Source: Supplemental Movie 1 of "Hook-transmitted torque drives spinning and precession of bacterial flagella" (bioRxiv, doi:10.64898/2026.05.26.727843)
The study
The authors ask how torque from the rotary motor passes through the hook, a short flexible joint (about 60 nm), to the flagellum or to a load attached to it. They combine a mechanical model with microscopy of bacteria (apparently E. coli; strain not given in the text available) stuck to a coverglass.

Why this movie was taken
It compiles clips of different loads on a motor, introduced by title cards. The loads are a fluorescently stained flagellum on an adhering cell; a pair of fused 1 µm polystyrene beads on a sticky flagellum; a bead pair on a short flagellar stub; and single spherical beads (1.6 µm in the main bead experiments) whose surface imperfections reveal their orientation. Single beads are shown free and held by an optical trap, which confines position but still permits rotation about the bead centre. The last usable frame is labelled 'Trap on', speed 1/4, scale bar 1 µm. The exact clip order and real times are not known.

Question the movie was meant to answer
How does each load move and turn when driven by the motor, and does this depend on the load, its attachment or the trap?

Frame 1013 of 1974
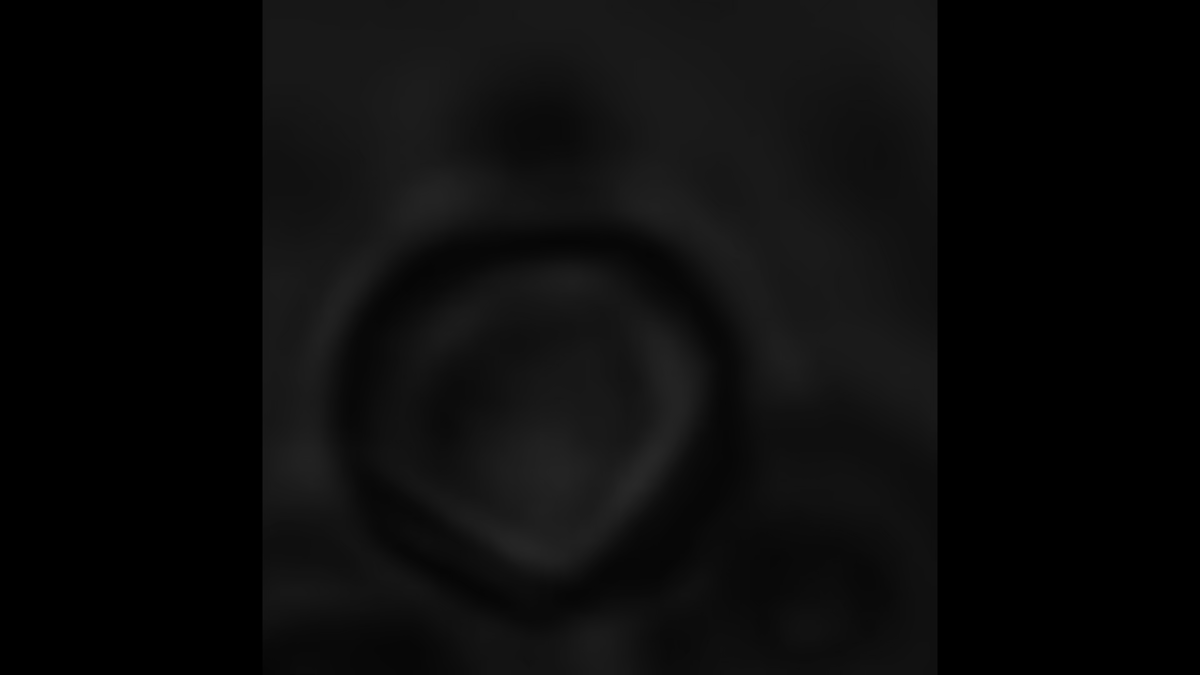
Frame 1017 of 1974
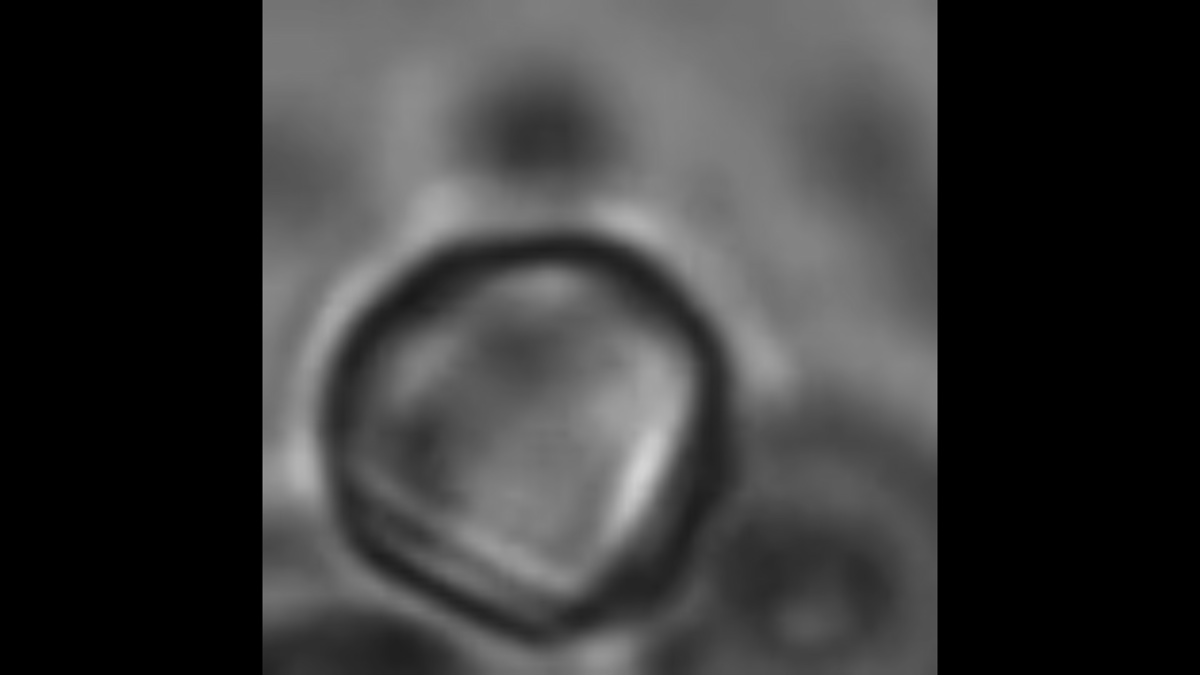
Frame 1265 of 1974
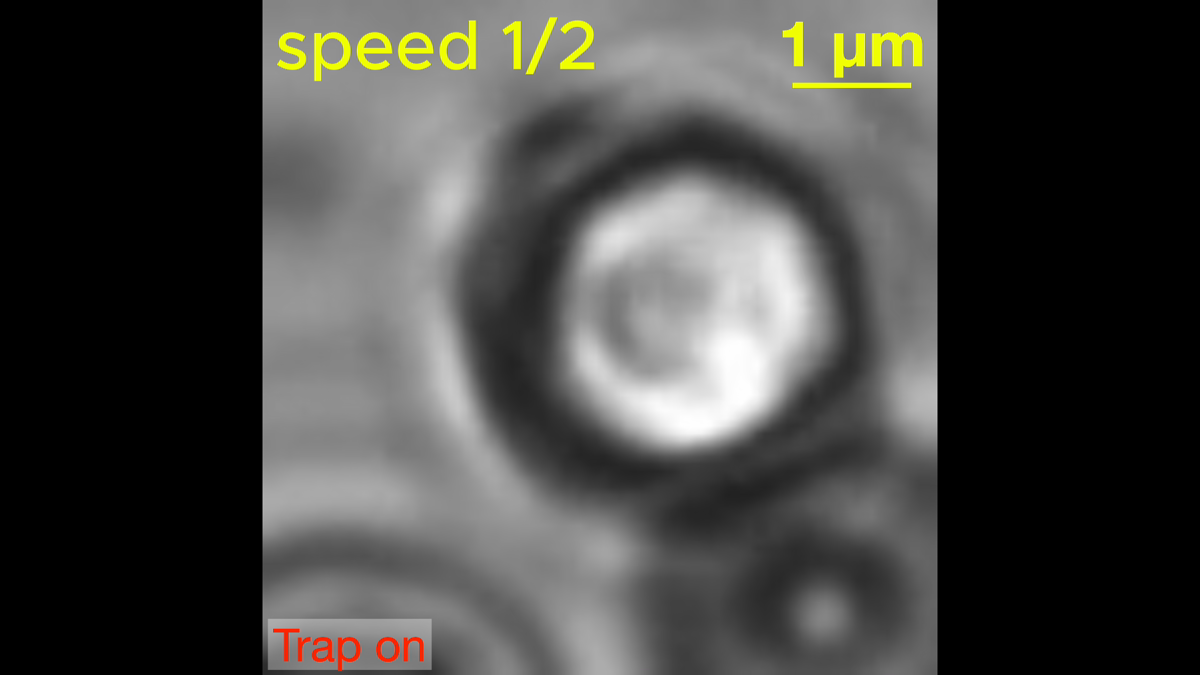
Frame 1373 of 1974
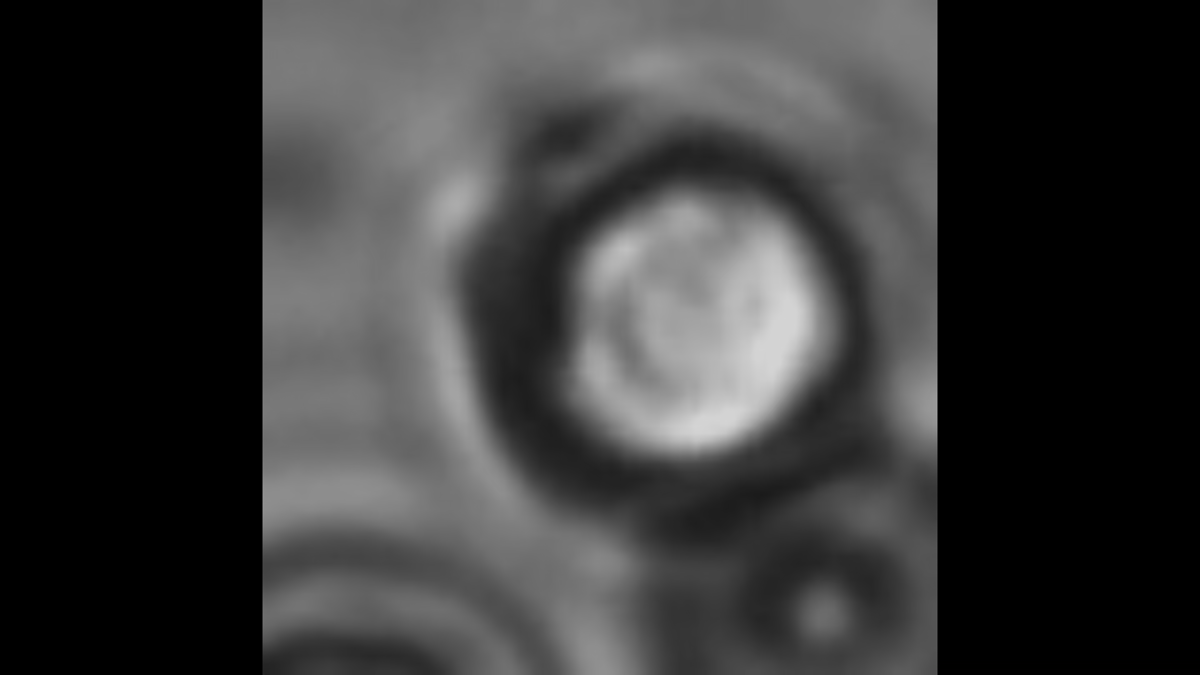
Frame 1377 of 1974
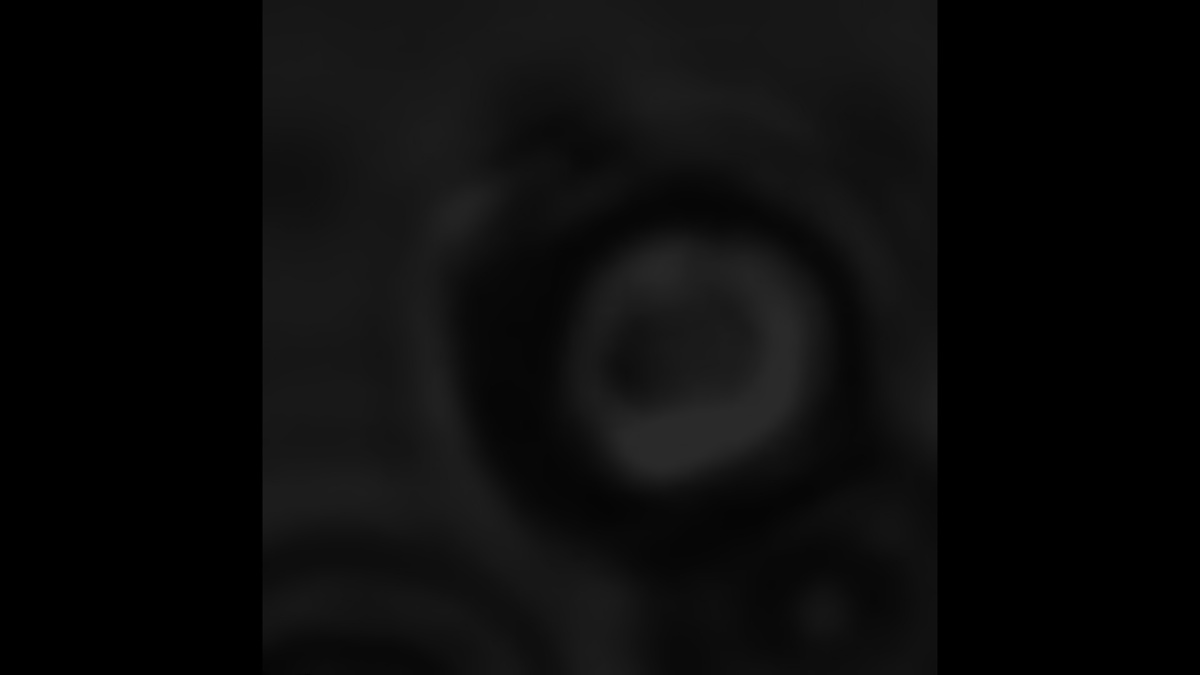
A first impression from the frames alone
One motor appears to switch from rigid turning to spin in place when its load is trapped. Seen: the free particle shows one pose cycle per circuit, every 27 frames or so. With the trap on, the wide orbit stops, but an ordered pose sequence goes on about every 21 frames without running backward. Inference: the hook, motor and load are the same, so rigid rotation is not a fixed hook property. Holding the load in place makes the hook work as a universal joint. Caution: the neighbours also change focus between the free and trapped parts (1127 versus 1184). The load may therefore have been at a new height, and losing contact with the cell or glass, rather than lateral confinement, may have freed it.

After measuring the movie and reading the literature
Trapped bead stops circling but keeps changing pose
In one clip of one motor, a large bead stops circling when a laser trap holds it but goes on through an ordered, faster cycle of poses, which the authors already report as spinning.

What cannot be shown comes first. This is one particle on one motor, trapped once and never released on film. A full net turn of the trapped load was not measured: my rotation fit failed on the free load and gave totals no better than shuffled frames. Focus also changed when the trap came on.

A flagellar motor turns its load through the hook, a short flexible joint. The load can be carried round the motor axis, fixed in pose relative to its path, or it can spin about the filament. The first reader proposed that one load changes from the first to the second when an optical trap holds it.

The pixels agree with the observation. Before the trap, the angular particle follows an ellipse of 0.35 by 0.67 µm semi-axes. Its centred texture repeats every 27.1 frames, like the orbit, as rigid carriage predicts. Once 'Trap on' appears at frame 1165, the centre's excursion shrinks about threefold, yet texture cycles every 21.3 frames. The small remaining centre motion advances the same way in 45 of 46 steps. A load rocking to and fro would pass each pose twice per cycle; mirrored-phase images differ about three times as much as same-phase ones, and a synthetic rocker was detected by the same test. A looping wobble without net turn remains possible.

The reader's caution is justified. Neighbours change focus at switch-on, and the load moves 0.87 µm, to outside its former orbit. Held position and lost contact therefore cannot be told apart. The cycle also speeds up about 1.27-fold, where the authors' drag formula with my rough dimensions gives about 1.13. Less wall drag, or heating of the chromium patches, might supply the rest; neither is tested.

The claim is the authors' own. They label this particle as rigidly rotating (Fig. 2c), write that it spins while trapped, citing this movie, plot the same for a circular bead (Fig. 5d), and note that contact forces suppress spin. Shimogonya and colleagues had already described spin with revolution and called the hook a torque diverter, without a trap (PMC4686982).

A second particle also keeps cycling when trapped, but it was curly when free and its period is unresolved. Supplemental Movie 2 has no trapped case.

Verdict: a real observation, already reported. What is left is a caution about this clip: height and position changed together with the trap. Repeated switching at fixed focus, with stepped trap height, would resolve it.

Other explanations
1. The trap draws the load off the cell or glass, and lost contact rather than held position permits the spin. For: focus change and 0.87 µm move to outside the orbit; the paper says contact suppresses spin. Against: the authors' model also gives rigid orbits without contact (Fig. 4a). About 0.45 that it contributes; compatible with the hook explanation.
2. To-and-fro rocking: rejected, with a working positive control. About 0.03.
3. Closed-loop wobble without net turn: not excluded; the net-turn fit is no better than shuffled orders. About 0.12. A rotor turning continuously makes it hard to sustain (inference).
4. The laser turns the irregular, chromium-patched particle. Such torque is known for non-spherical particles (PMC13357792, abstract only). Against: Fig. 5d's trapped bead keeps its free frequency. No trapped motorless particle is shown. About 0.05.
5. Extra speed from heating of chromium patches (patches described), less wall drag, or changed motor torque: untested.
6. Splice or display artefact: plain background is continuous across the switch. Aliasing is disfavoured only by eye; it would change the rates, not the 1:1 locking.

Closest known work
Nearest: the source preprint 10.64898/2026.05.26.727843 (text, supplement, Figs 1-5 and SI Fig. 1 opened): same finding, same particle.
Nearest other paper opened: PMC4686982, Shimogonya 2015 (passages). Same: spin plus revolution of a flagellum on a fixed cell, the tilted hook acting as a 'torque diverter, like a universal joint'. Differs: no trap, no switch from rigid orbit to spin.
PMC9133114 (passages): hook stiffening in bead assays; passages read describe no such switch.
PMC11633141 (passages): traps the cell body, not a motor-driven bead.
PMC5339722, PMC9426426: abstracts only; magnetic tweezers.
Pilizota 2007 optical angle clamp: cited by the source, not opened.
Left as new: only the measured speed ratio, focus change and displacement in this clip.

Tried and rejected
Net rotation by sphere-model registration: failed on the free load and no better than shuffled orders. To-and-fro rocking: rejected. In-between frames to settle aliasing: not available. Second particle's period: unresolved. Trap control in Supplemental Movie 2: none. Seven literature searches found no earlier trap-induced switch; coverage is limited to open papers.

